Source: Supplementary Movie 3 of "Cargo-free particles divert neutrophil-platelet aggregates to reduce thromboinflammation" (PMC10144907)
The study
The authors inject drug-free polymer particles into the blood of mice with body-wide inflammation, film vessels of the mesentery in the living, anaesthetised animal, and ask whether the particles affect how neutrophils and platelets attach to the vessel wall.

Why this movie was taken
It is the example for one treatment group. A 3-4-week-old female C57BL/6 mouse received bacterial lipopolysaccharide (LPS, 5 mg/kg, into the abdomen) and, at the same time, untargeted 2 µm polystyrene particles coated with a control antibody (about 10 mg/kg, into the blood behind the eye). The mesentery was imaged about 3 h later, with a 25x objective. Blue: neutrophils (Ly6G, Brilliant Violet 421). Red: platelets (GP1b, DyLight 649). Green: particles (FITC). Vessels about 150 µm wide were chosen; only cells and particles inside the vessel were counted. Single panel, 60 frames; the printed clock runs from 0 to 49.687 s, about 0.84 s per frame (the methods state 100 ms). Scale bar 10 µm.

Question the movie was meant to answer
How do neutrophils, platelets and particles behave in an inflamed vessel when particles are given together with LPS, and which stay in place or move?

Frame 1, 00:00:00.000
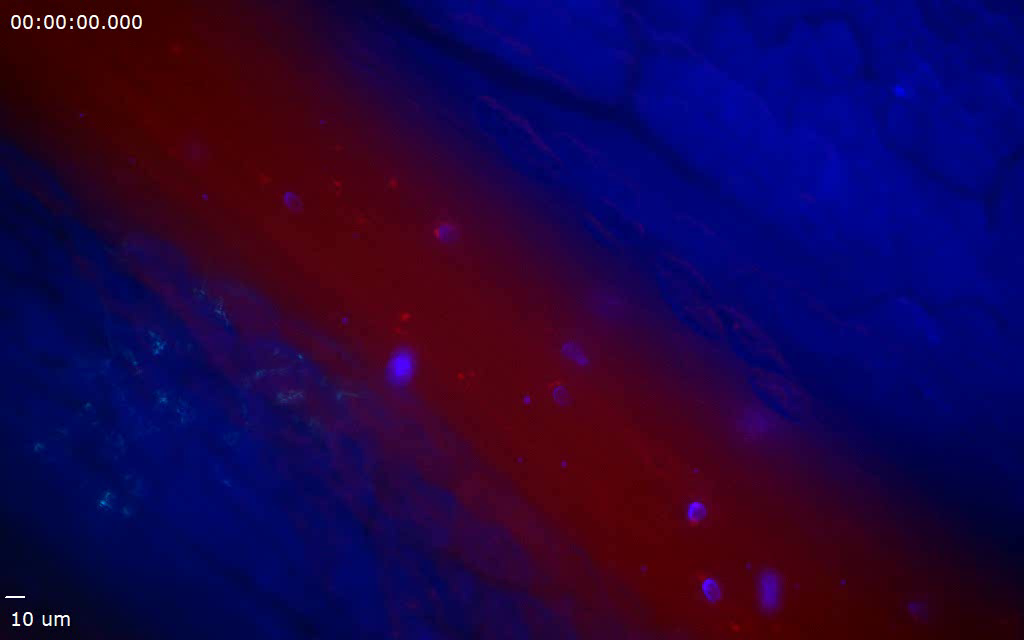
This is a mesenteric vessel, probably a venule, running between rounded cells that look like fat. The baseline here is rolling without arrest: in the study's vessel without LPS, many neutrophils move along it at roughly 20–50 µm/s and none stays put. That fits P-selectin rolling, which surgical exposure alone induces in mouse cremaster venules at about 33 µm/s (PMC3102115). LPS adds the step to arrest: in other inflamed venules, selectins slow neutrophils and chemokine-activated integrins then bind ICAM-1 and hold them firmly. Platelets can bind the activated wall or captured neutrophils. The experiment asks whether circulating particles disturb this, perhaps by occupying neutrophils or drawing them elsewhere.

About three hours after LPS, roughly ten Ly6G-positive neutrophils are scattered singly across the lumen, without a continuous lining of cells. Several are sharply outlined and about 10 µm across, so they are probably slow or attached to the wall nearest the objective; blurred ones may be moving or lie at another depth. GP1b signal fills the lumen as a haze, probably flowing platelets plus unbound antibody, while small bright GP1b spots suggest a few slow or attached platelets. One spot touches a neutrophil, a possible platelet–neutrophil contact.

No distinct particle is evident inside the vessel. The feathery FITC-channel signal outside it does not resemble 2 µm spheres and may be tissue autofluorescence. Only later frames can separate attached from moving cells.

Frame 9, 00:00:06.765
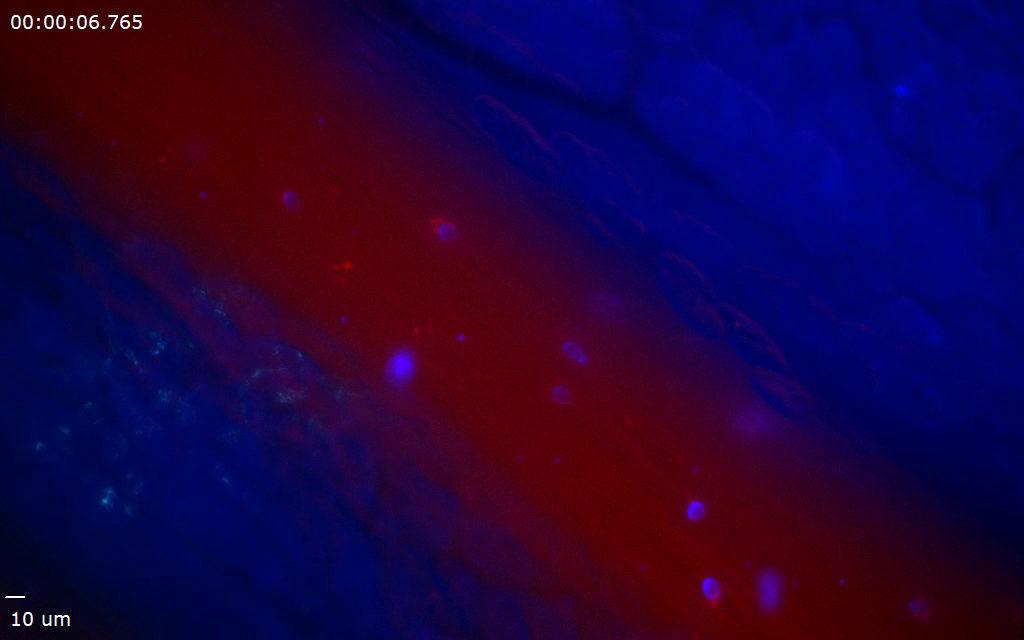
The neutrophils are behaving as firmly adherent cells: over 6.8 s nearly every Ly6G-positive cell holds its place against the flow. Rolling neutrophils would normally travel several cell lengths in that time, so integrin–ICAM-1 arrest is likely. The blurred cells hold too, so they probably lie at another depth, not in motion as I had suggested. One arrested cell keeps a tail on its upstream side, perhaps a uropod or membrane tether under shear.

Platelets behave differently. Several GP1b-bright spots move steadily along the vessel in one direction at about 5–7 µm/s by the printed clock. Free blood should be far faster, so these platelets are probably rolling or repeatedly catching on endothelium, perhaps through GP1b with von Willebrand factor or P-selectin. A Ly6G-positive speck too small for a neutrophil creeps alongside, perhaps a cell fragment. One platelet contact persists on an arrested neutrophil, with GP1b now on its downstream side. No FITC particle is recognisable in the lumen.

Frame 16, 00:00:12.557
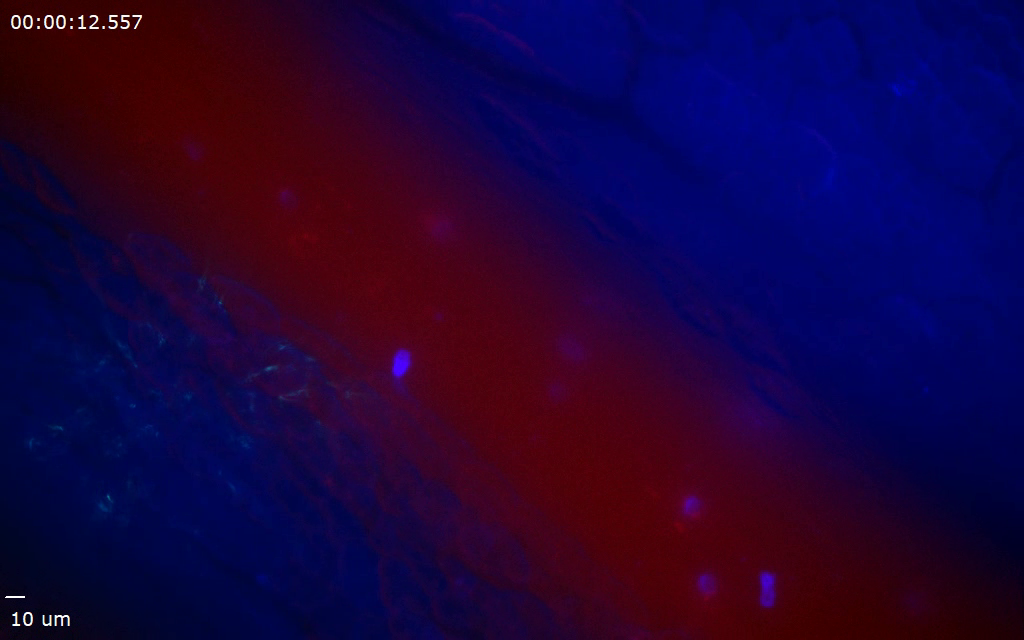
The neutrophils remain arrested for the full 12.6 s, which strengthens the case for firm, probably integrin-dependent adhesion. The focal plane drifts away from the near wall, so those cells fade without detaching. The bright cell at the vessel's edge instead sharpens into an elongated body about 16 µm long. It is probably flattened on the side wall or crawling, though it could lie just outside. What looked like one blurred cell resolves into two touching Ly6G-positive bodies, probably neighbouring neutrophils, which corrects my count.

Platelets keep translocating downstream at roughly 4–5 µm/s, until defocus hides them, while Ly6G-positive specks creep along more slowly. New GP1b spots appear around an arrested neutrophil by 10 s, and signal beside it is still present at 12.6 s. This could be P-selectin–PSGL-1 capture or a succession of slow platelets.

No FITC particle is recognisable in the lumen. The extravascular signal now resolves into fixed, fibre-like strands, favouring matrix autofluorescence.

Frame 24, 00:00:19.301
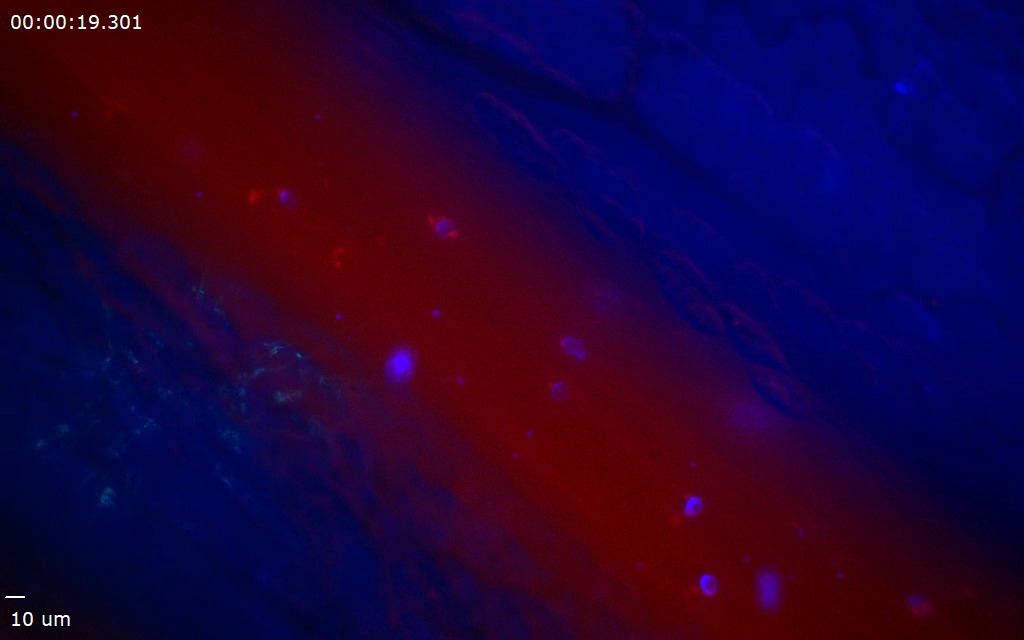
The neutrophils are still anchored to the endothelium after 19.3 s. As focus returns to the near wall, Ly6G-positive cells reappear where they had faded, confirming that they had not detached. Several show a membrane rim around a darker centre, and one stretches along the flow axis. The edge cell and touching pair blur at the same time, so they lie at another depth; the edge cell's rounder outline is defocus, not a shape change.

Two GP1b-positive groups keep translocating along the wall at about 4–5 µm/s. One passes an arrested neutrophil and continues, so meeting a neutrophil does not guarantee capture. GP1b spots now flank another arrested neutrophil, possibly through platelet P-selectin and neutrophil PSGL-1.

At least four Ly6G-positive specks stay fixed, correcting my impression that the specks generally creep. They may be neutrophil membrane remnants or antibody aggregates; they show no recognisable FITC, so I cannot call them particles.

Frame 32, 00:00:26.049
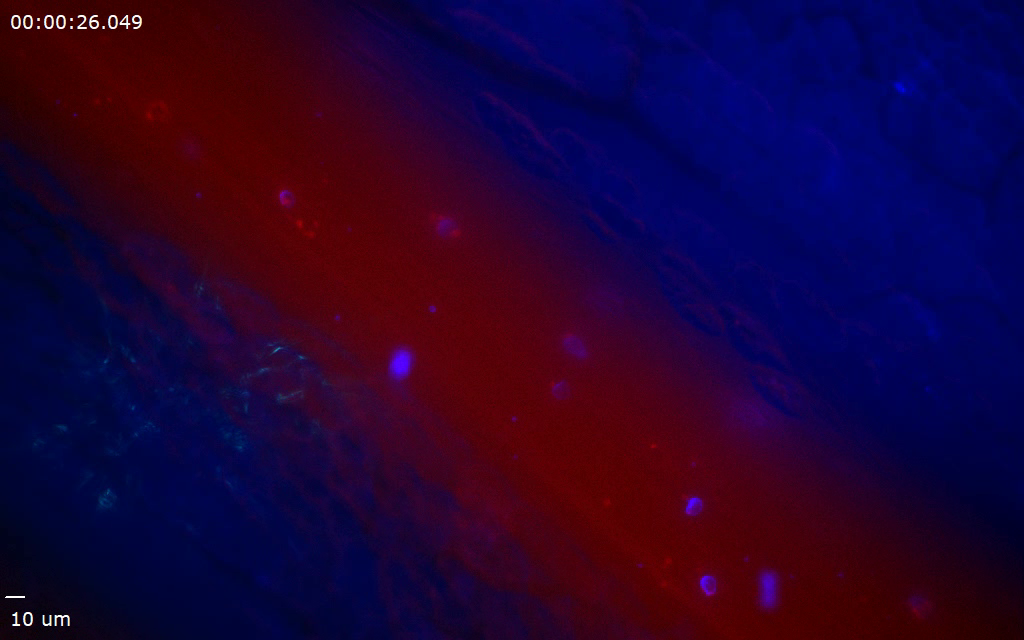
The platelets are moving in a stop-and-go fashion, while every neutrophil I can follow stays arrested through 26 s. The leading GP1b group covers about 35 µm in 2.6 s and slows over a faint, arrested neutrophil near the downstream end. About 3 s later it jumps another 20 µm or so within one frame, so "steadily at 4–5 µm/s" was too simple. Bonds probably form and break here, perhaps P-selectin–PSGL-1 or GP1b–von Willebrand factor. The trailing group averages about 3 µm/s.

Both groups keep a cell-sized arc, and the leader now looks like a ring about 10 µm across. They may be platelets riding on a rolling, Ly6G-negative leukocyte, or simply a loose platelet cluster.

GP1b signal now persists on the arrested neutrophil between these groups, consistent with platelet capture. At least three Ly6G-positive specks sweep downstream in separate lanes at up to about 50 µm/s, two of them slowing to about 10 µm/s before they disappear from view. Not all specks are therefore firmly wall-bound; some touch the wall only briefly or travel in the slow stream beside it. No FITC particle is recognisable in the lumen.

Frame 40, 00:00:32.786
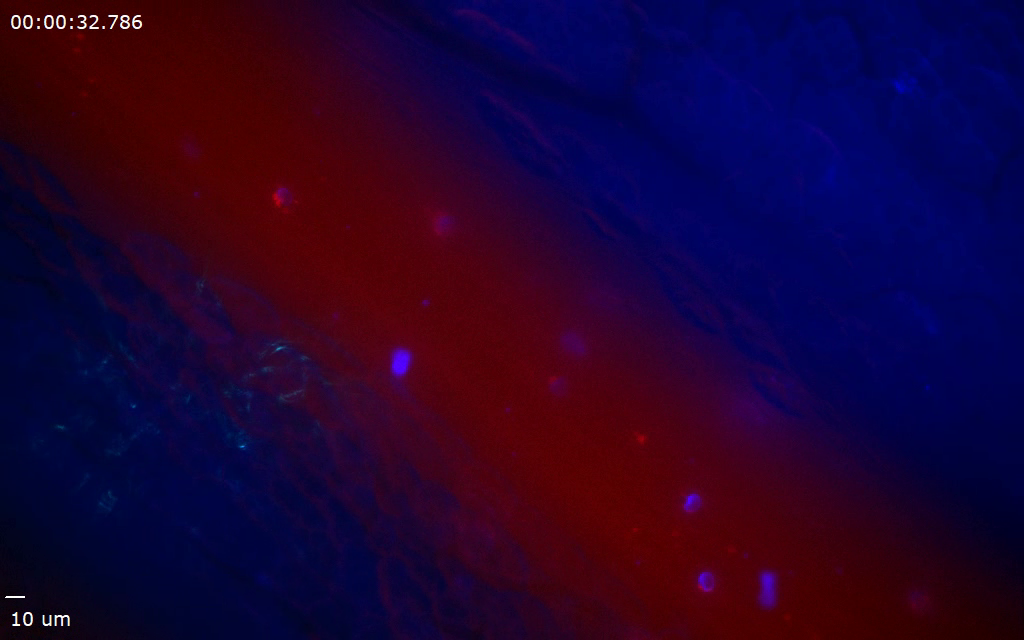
The neutrophils stay arrested, and one of them now gains GP1b-positive platelets. The trailing platelet group starts about 20 µm upstream of this cell, closes in at roughly 3 µm/s with a slower phase midway, and lies over or around it by 32.8 s, with its brightest GP1b on the side facing the vessel edge. This fits capture, probably P-selectin binding PSGL-1, but an overlap of about a second could equally be a group rolling past at another depth. The group strings out and then compacts, which favours a loose platelet cluster over my rolling-leukocyte idea.

The leading group again lurches, running at about 10–15 µm/s for some 3 s and then slowing to a few µm/s near the downstream end, as expected if bonds break and re-form. Farther upstream, one bright GP1b spot creeps under 10 µm in the whole interval, probably a more firmly tethered platelet or small aggregate. GP1b fades on another arrested neutrophil, but focus drift could explain that. No FITC particle is recognisable in the lumen.

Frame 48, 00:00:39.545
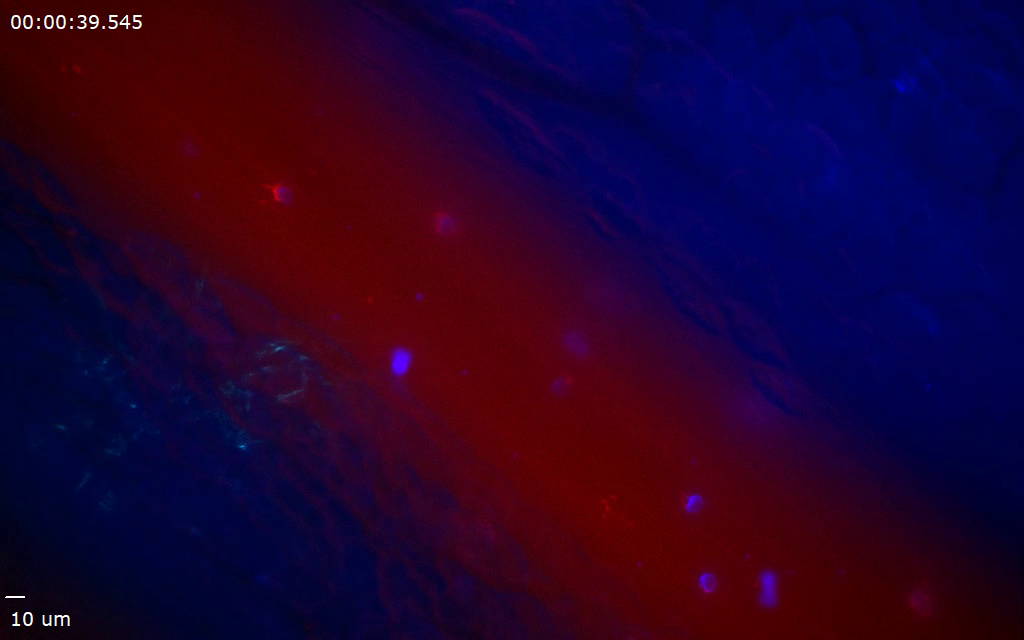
The arrested neutrophil that had just met the trailing platelet group now appears to hold it. GP1b signal stays on this cell for the whole 6.8 s, whereas a group moving at its former 3 µm/s would have rolled about 20 µm past, so capture, probably through P-selectin and PSGL-1, is now favoured over a passing overlap. The bond looks loose: the platelets rearrange around the cell and end strung out from its downstream side, as if flow were pulling on them, so some may soon leave.

Upstream, the bright platelet I called more firmly tethered disappears from its site by about 36 s, while nearby neutrophils stay in focus; it probably detached, so that hold was temporary. Another loose platelet cluster creeps about 20 µm downstream.

All neutrophils I can follow remain arrested. The Ly6G-positive specks differ: one slips about 4–5 µm downstream, another that had been nearly still is released and runs about 30 µm, reaching about 9 µm/s before it slows again, and others stay fixed. This suggests weak wall attachments that can give way and re-form. No FITC particle is recognisable in the lumen.

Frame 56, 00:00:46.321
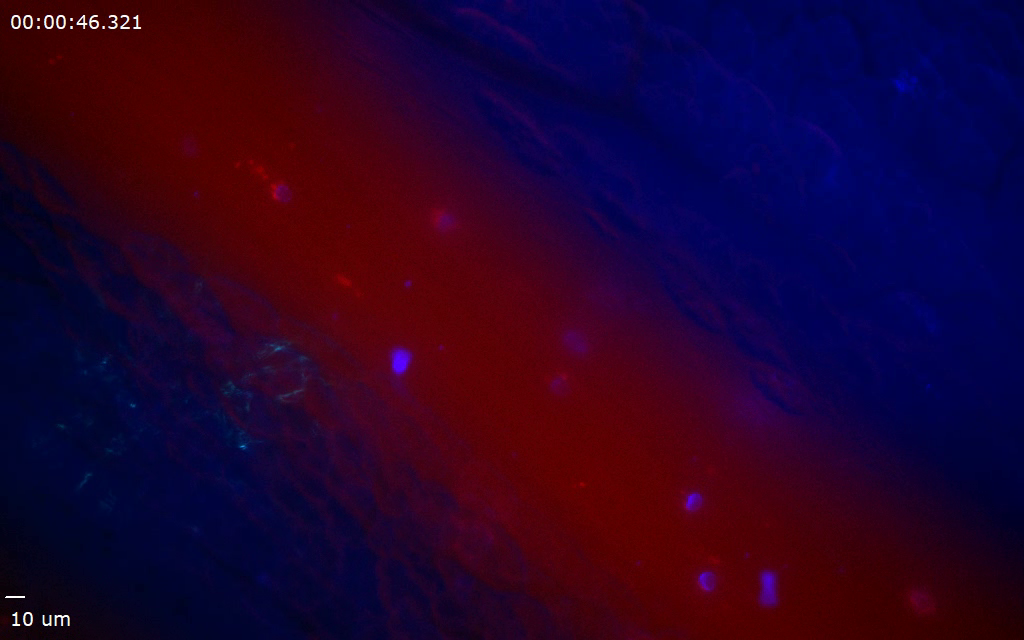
The arrested neutrophil that caught the platelet group is now losing part of it to flow, first slowly and then in a burst. From about 41–42 s one GP1b spot stands clear of its downstream side and creeps from roughly 16 to 28 µm away at about 2 µm/s. In the last second or two more platelets fill in behind it as a row of spots, while some remain on the cell. This supports a weak, reversible tether, probably P-selectin–PSGL-1 bonds failing one after another under load, with contact lasting over 12 s in all.

Other platelets keep translocating in steps. The loose upstream cluster compacts and advances about 17 µm, at under 3 µm/s. A GP1b spot near the vessel edge pauses for about 2.5 s; after it moves on, GP1b lies there as spots stretched along the flow, which may include a second group.

Every neutrophil I can follow stays firmly arrested, so shear that peels platelets away does not dislodge these cells. Two Ly6G-positive specks slip about 8 and 17 µm downstream, the second mostly in a late jump, while another stays fixed; their wall attachments thus differ in strength. No FITC particle is recognisable in the lumen.

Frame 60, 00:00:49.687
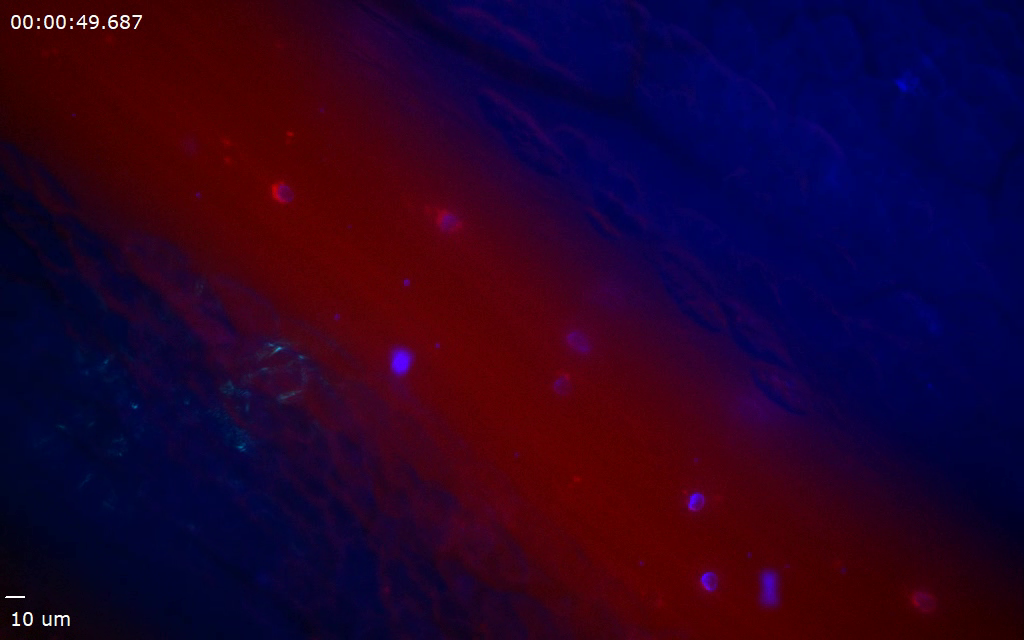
The platelets that strung out from the arrested neutrophil now part from it. They drift another 10 µm or so downstream and break into separate GP1b spots, while a bright crescent stays on the cell's downstream side. Some platelet–neutrophil bonds, probably P-selectin–PSGL-1, therefore outlast others. GP1b also persists on two other arrested neutrophils. Platelets on the wall are just as varied: one cluster shrinks to a single spot and then vanishes within about 2 s, probably released into the stream, while another creeps only about 4 µm.

Every neutrophil I can follow has held for the full 49.7 s without measurable crawling, as expected for integrin-dependent arrest, and the Ly6G-positive specks I can follow stay put.

No recognisable FITC particle has appeared in the lumen. At 3 h most may have been cleared, probably by liver and spleen macrophages, but fast or out-of-focus particles could be missed. Without an LPS-only vessel, this movie cannot show whether particles altered adhesion.

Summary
LPS activates venular endothelium. In other inflamed venules, selectins slow passing neutrophils, integrin–ICAM-1 bonds arrest them, and platelets bind reversibly to the wall or to these neutrophils. In the study's vessel without LPS, neutrophils move along it at tens of µm/s, probably rolling, and none stays. Here arrest was already established at 0 s: about ten Ly6G-positive neutrophils lay scattered, and every one I could follow held to 49.7 s without clear rolling or crawling. Fading near 12.6 s was loss of focus, since the cells reappeared in place by 19–26 s.

Platelets were far more mobile. Many translocated in the flow direction, averaging about 3–7 µm/s, with pauses and lurches. One group approached an arrested neutrophil, reached it by 32.8 s and remained at 39.5 s. From about 41 s flow peeled platelets off its downstream side, first singly and then as a row by 46.3 s; at 49.7 s separate spots had left while a GP1b crescent stayed. Firm neutrophil adhesion thus coexisted with weaker platelet bonds, probably P-selectin–PSGL-1. The molecules are inferred. If frames were really 100 ms apart, these speeds would be about eightfold higher and the durations correspondingly shorter.

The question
The movie answers this partly. Neutrophils stay in place: compare 0, 26.0, 39.5 and 49.7 s. Most visible platelets move intermittently, but some remain on neutrophils, best shown by the capture and partial release between 26.0 and 49.7 s. Particle behaviour is not answered, because no recognisable FITC particle appears in the lumen, whereas in the study's targeted-particle movie a single particle on or in a Ly6G-positive cell is obvious. Particles held by the neutrophils in focus should therefore have shown. They may have been cleared by about 3 h, or may be too fast, dim or out of focus to see. The fibre-like extravascular signal is probably autofluorescence, since the LPS-only movie, made without particles, also has FITC-channel signal outside the vessel. The LPS-only vessel also holds neutrophils, but one vessel per group cannot show whether particles changed adhesion, and arrest began before filming.

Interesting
First, platelets gather mainly on the downstream side of an arrested neutrophil, most clearly at 39.5–49.7 s. Sheltered flow or a PSGL-1-rich uropod could retain them. I am fairly sure of the position on this cell but unsure of the cause. PSGL-1 labelling, P-selectin or PSGL-1 blockade and altered flow would test it.

Second, some Ly6G-positive specks stay fixed while others creep or hop; between 26.0 and 49.7 s one slips about 20 µm and another about 50 µm, mostly in two bursts. Similar specks lie in the LPS-only vessel, so they do not depend on particles. They could be neutrophil vesicles, tether remnants or antibody aggregates. Their movement is clear, their identity is not. Isotype antibody, a membrane reporter and neutrophil depletion would separate these.

Third, platelets translocate as groups, one forming a cell-sized ring at 26.0 s. Loose clustering seems likelier than platelets riding on a Ly6G-negative leukocyte, because another group repeatedly stretched and compacted, but confidence is low. CD45 labelling with faster imaging, plus GP1b–von Willebrand factor blockade, would test both identity and adhesion.

